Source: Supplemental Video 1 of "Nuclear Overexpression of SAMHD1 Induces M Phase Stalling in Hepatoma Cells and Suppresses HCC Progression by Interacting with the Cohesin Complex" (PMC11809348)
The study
The authors examine SAMHD1, a dNTP-hydrolysing enzyme, in patient liver tumours, in mice lacking it in hepatocytes, and in human hepatoma cell lines made to overexpress it in the nucleus, including how these cells go through the cell cycle.

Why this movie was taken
It is one of a pair comparing control and SAMHD1-overexpressing HepG2 cells. From the order in which the text cites the pair, this one should be the control (empty-vector lentivirus); the caption itself does not say so. Cells were held in G2 with 4 µM RO-3306 for 20 h, then put in fresh medium with 0.1 µM Hoechst 33342 and filmed at 37 °C. Blue is Hoechst (DNA); the grey image is probably transmitted light (not stated). Single panel, 17 frames. Images were taken every 3 min for up to 4 h; the frames carry no clock or scale bar, and the time of the first frame after release is not given.

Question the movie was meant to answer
How do the chromosomes and cell shape change over time after release from the G2 block, and how long does each stage take?

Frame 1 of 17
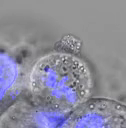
This HepG2 hepatoma cell has already entered mitosis and is in prometaphase, with its chromosomes loosely grouped in a band rather than set in a tight metaphase plate. RO-3306 holds cells at the end of G2 by blocking CDK1, the kinase that, with cyclin B, drives mitotic entry. Once the drug is washed out, CDK1 becomes active: chromatin condenses, the nuclear envelope breaks down, and the actomyosin cortex stiffens and rounds the cell. Spindle microtubules then capture and align the chromosomes, and the spindle checkpoint delays anaphase until the kinetochores are attached. The movie probes how long each of these steps takes, probably in the control for comparison with SAMHD1-overexpressing cells.

Here the Hoechst-stained DNA forms a ragged, oblique band with lumpy projections and no smooth nuclear outline, as expected of condensed chromosomes after envelope breakdown. One frame cannot place the cell early or late in prometaphase, because a tilted plate or a passing grouping of unaligned chromosomes could both look like this. The spindle itself is unlabelled. The cell body is nearly spherical, and refractile granules, probably lipid droplets or other vesicles, lie mostly outside the chromosome region. The neighbour to one side keeps a broad, smooth-edged nucleus typical of interphase, so cells here are not all at the same stage. Because the time since release is unknown, the G2-to-prometaphase interval cannot be measured from this frame.

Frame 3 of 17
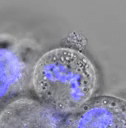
The cell is still in prometaphase, and its chromosomes are being rearranged rather than settling into a flat plate. The oblique band of Hoechst-stained DNA first splays into separate lumpy projections, then gathers into a bent, L-shaped arc by this frame, about 6 min later if the frames are consecutive 3-min acquisitions. Kinetochore microtubules and motors probably drive this reshuffling. No sister sets separate, consistent with the spindle checkpoint still restraining anaphase.

The arc wraps around a finely textured zone largely free of granules, which lie outside it. This is probably part of the spindle excluding organelles, though microtubules are unlabelled. A bent arc could be a partial chromosome ring around a forming bipolar spindle, a curved array facing one dominant pole, or an early sign of a multipolar spindle; changing tilt or focus could also contribute. In human cells early prometaphase chromosomes often take a convex rosette arrangement before congressing to the equator (PMC5832872), so a curved array need not be abnormal. The cortex stays round, so the cell remains in its mitotic shape, while the adjacent nuclei in focus stay interphase-like.

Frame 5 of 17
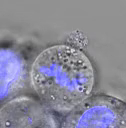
The cell is drawing its chromosomes back toward a common plane, but alignment is incomplete and it remains in prometaphase. The L-shaped arc first opens into a kinked, zigzag chain, then the middle fills in to form a thicker oblique band, while lumps at one end still splay toward the cortex. Chromosomes probably shift as kinetochore attachments are made and corrected, with microtubule dynamics, CENP-E and chromokinesins moving them toward the spindle equator. Rotation of the spindle or a change in focal plane could account for part of the straightening.

The loss of the arc weakens the idea of a lasting array around one dominant pole and favours a bipolar spindle, although the splayed end keeps a multipolar one possible. With no sister sets separating and the cell still round, the spindle checkpoint is probably still holding off anaphase, at least 12 min into the visible mitosis if frames are 3 min apart. The neighbouring nuclei remain interphase-like.

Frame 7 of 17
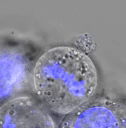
The cell has now gathered nearly all of its chromosomes into one plane and is in late prometaphase, close to metaphase. At frame 6 the chromosomes still form a wavy chain with a faint lump trailing at the formerly splayed end; by frame 7 that lump is no longer distinct and the Hoechst-stained DNA is a continuous, straighter band. The stragglers have probably congressed as their kinetochores gained attachments to both poles, though a focal shift may hide some.

Granules also retreat from the side of the band where they were crowded, while the opposite flank was already sparse, so both flanks now have cleared zones. Two half-spindles excluding organelles would explain this, which further favours a bipolar spindle. The ends remain thick and uneven, and no sister sets separate, so the checkpoint is probably still unsatisfied or only just being satisfied, at least 18 min into the visible mitosis at 3-min intervals.

From frame 6, one adjacent rounded cell shows the edge of a dense DNA mass without a visible nuclear outline. It may be mitotic too, but most of the mass lies outside the field, so its stage cannot be read.

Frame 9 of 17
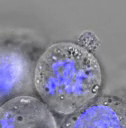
The cell is probably starting to pull its sister chromatids apart, although anaphase cannot yet be called with certainty. At frame 8 the Hoechst-stained DNA thickens along both sides but remains one oblique band, still close to a metaphase plate. The large change comes in the next interval, nominally 3 min: the DNA's spread at right angles to the band grows about 1.7-fold while its length along the band shrinks, and it becomes several lobes joined around DNA-poor gaps.

Chromatids beginning to move toward poles on either side of the plate would widen the array in just this direction. That would mean the checkpoint has been satisfied and separase has begun cutting cohesin, neither of which is labelled here.

Spindle rotation is the main alternative, because it would turn the plate partly face-on and show chromosomes arranged around a hollower centre. A multipolar spindle, with chromosome arms lying between three or more poles, or chromosomes scattering from the plate could also give lobes.

There are no two clearly separated sister sets and no cleavage furrow, and the cortex stays round, so the exact onset remains open, about 24 min into the visible mitosis.

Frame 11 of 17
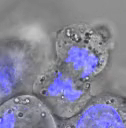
The cell has passed through anaphase and is starting to divide its cytoplasm. At frame 10 it elongates and its Hoechst-stained DNA resolves into two unequal-looking masses still joined by strands; by frame 11 two separate sets of similar size face each other across a DNA-poor midzone, and the cortex is indented on both sides between them. The checkpoint has therefore released: APC/C-Cdc20 activation would let separase cut cohesin and lower cyclin B-CDK1 activity. Spindle elongation probably drives the sets apart while midzone signals activate RhoA to build the contractile actomyosin ring.

Two sets and one furrow make division bipolar in this plane. The sets part at right angles to the earlier oblique band, so that band served as the division plate and the lobed array at frame 9 was probably early anaphase. The strands at frame 10 may be lagging arms or a chromatin bridge; none clearly spans the midzone now, though focus has shifted. Visible mitosis before anaphase thus lasted about 21–27 min, with furrowing evident by about 30 min at 3-min spacing.

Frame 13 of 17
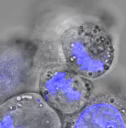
The cell has pinched into two daughters and entered telophase. Most of the furrowing happens in the first interval, nominally 3 min: the indented waist closes to a narrow contact as the chromosome sets move farther apart. By frame 13 the sets have stopped separating and the daughters are rounded and pressed together, so the contractile ring has probably constricted around the midzone microtubules. A thin bridge or midbody cannot be resolved, so abscission cannot be called.

Each set now forms a compact band curved around its poleward side. Kinetochore fibres of similar length converging on one focused pole would probably leave the chromosomes in such an arc. Granules crowd into that hollow in one daughter. The chromatin stays dense and irregular, with no smooth nuclear outline, so decondensation is not yet apparent; nuclear envelope reassembly may have begun unseen. No Hoechst-stained DNA crosses the cleft, which weakens the chromatin-bridge idea. Near-complete furrowing thus comes about 33–36 min into the visible mitosis. The neighbour's DNA is still visible only at the field edge, so its stage remains unknown.

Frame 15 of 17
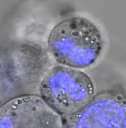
The two daughters remain in telophase, and their chromosome sets seem to be consolidating into nuclei. Over nominally 6 min, both masses of Hoechst-stained DNA gain roughly a sixth to a fifth in visible area. The lower daughter's band becomes clearly thicker, most of all by frame 15, while the upper daughter's grows mainly by spreading into two lobes. As CDK1 substrates lose their phosphates, BAF and lamins probably help membrane enclose the chromatin as one mass, and decondensation may be starting. In human RPE1 cells total chromosome volume rises in late anaphase and jumps once nuclear envelope is laid down in telophase (PMC11346515), which would fit this growth. The edges are still irregular, unlike the smooth interphase nucleus next door, so a finished nucleus cannot be called; a tilted band could also look larger.

The daughters shift around their contact, and a clearer cleft now separates their convex borders. A midbody may still tether them, but none is resolved, so abscission remains unproven. Both daughters stay round, so respreading has not begun about 42 min into the visible mitosis, roughly 15–21 min after anaphase onset. Granules stay mainly poleward of the DNA, now crowding its hollow in the lower daughter too.

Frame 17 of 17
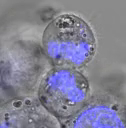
The daughters remain in late telophase, with their chromatin continuing to consolidate into nuclei. In the upper daughter, the two lobes of Hoechst-stained DNA merge into one broader mass, mostly in the first nominal 3 min; the lower daughter's stays bent and lobed. Continued nuclear assembly and early decondensation could explain the broadening, but so could tilt or the focal shift by the last frame. Neither mass has the smooth outline of the interphase nucleus nearby.

Granules gather at the upper daughter's far pole, possibly carried by dynein toward the centrosome as interphase microtubules regrow. Fine projections now show on its surface, perhaps retraction fibres or filopodia, but both daughters remain round, without clear respreading. Their cleft looks less distinct, so abscission remains undecided.

The movie ends about 48 min into visible mitosis, 21–27 min after anaphase onset. It brackets anaphase and furrowing, but not mitotic entry, abscission or return to interphase. As one cell, it cannot set a control average.

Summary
RO-3306 holds cells in late G2 by inhibiting CDK1. After washout, CDK1–cyclin B drives chromatin condensation, envelope breakdown and rounding, and the spindle checkpoint restrains anaphase while chromosomes attach. This HepG2 cell is already round and in prometaphase at frame 1 (0 min, assuming 3-min spacing). Its chromosomes rearrange from a ragged band into an arc and back toward one plane, nearly aligning by about 18 min. At 24 min (frame 9) the array widens at right angles to that plane and becomes lobed, probably early anaphase, and two masses joined by strands appear at 27 min. Anaphase therefore probably starts at 21–27 min, after checkpoint release frees separase and lowers CDK1 activity. The cortex furrows by 30 min and closes to a narrow contact by 33–36 min, presumably through an actomyosin ring. From 36 to 48 min the daughters' chromatin broadens, consistent with nuclear reassembly, but no smooth nuclei form and the daughters stay round.

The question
The movie answers it partly. Chromosomes gather unevenly from frames 1 to 8, so visible prometaphase and metaphase last at least 21–27 min. They separate over frames 9–11, at right angles to the plate. The cell elongates at frame 10, furrows at 11 and is nearly divided by 12–13, about 6–15 min after anaphase onset. Telophase lasts at least 12 min (frames 13–17) and is unfinished. Mitotic entry precedes the movie, so neither the time from release nor the full length of prometaphase can be measured; the prometaphase–metaphase boundary, abscission and respreading are also undefined. In the paired movie a vacuolated cell stays round and undivided, with an irregular chromatin mass, through all 17 frames. That contrast fits reading this dividing cell as the control, but one cell on each side cannot establish an effect of SAMHD1.

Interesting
1. The cell enters anaphase after only a short, uneven plate (about frames 6–8), and strands join its chromosome masses at frame 10. This could mean weak attachments, lagging arms or a chromosomally unstable line, or only tilt. In RPE-1 cells RO-3306 release did not raise lagging or bridging chromosomes (PMC12112338), so the drug alone need not explain the strands, though HepG2 may differ. Confidence is low to moderate. Label kinetochores and tubulin, image in 3D, and score lagging chromosomes and later micronuclei, with and without RO-3306.

2. Refractile granules crowd one flank of the chromosomes early (frames 1–5), and the upper daughter shows more of them in most frames from 12 to 17, though not at 14. Sisters may inherit lipid droplets or other vesicles unequally. Confidence is low to moderate for this plane, because focus changes what is seen, and low for the whole cell. Label droplets and lysosomes, and count them in z-stacks of both daughters.

3. A rounded neighbour shows the edge of a dense DNA mass from frame 6, while another keeps an interphase-like nucleus. Release may be asynchronous, with this neighbour also in mitosis, but its DNA is cut off by the field edge, so neither its stage nor any delay can be read. Confidence is low. Film wider fields from washout with cyclin B and tubulin reporters, and vary Hoechst and light dose to test for stress.

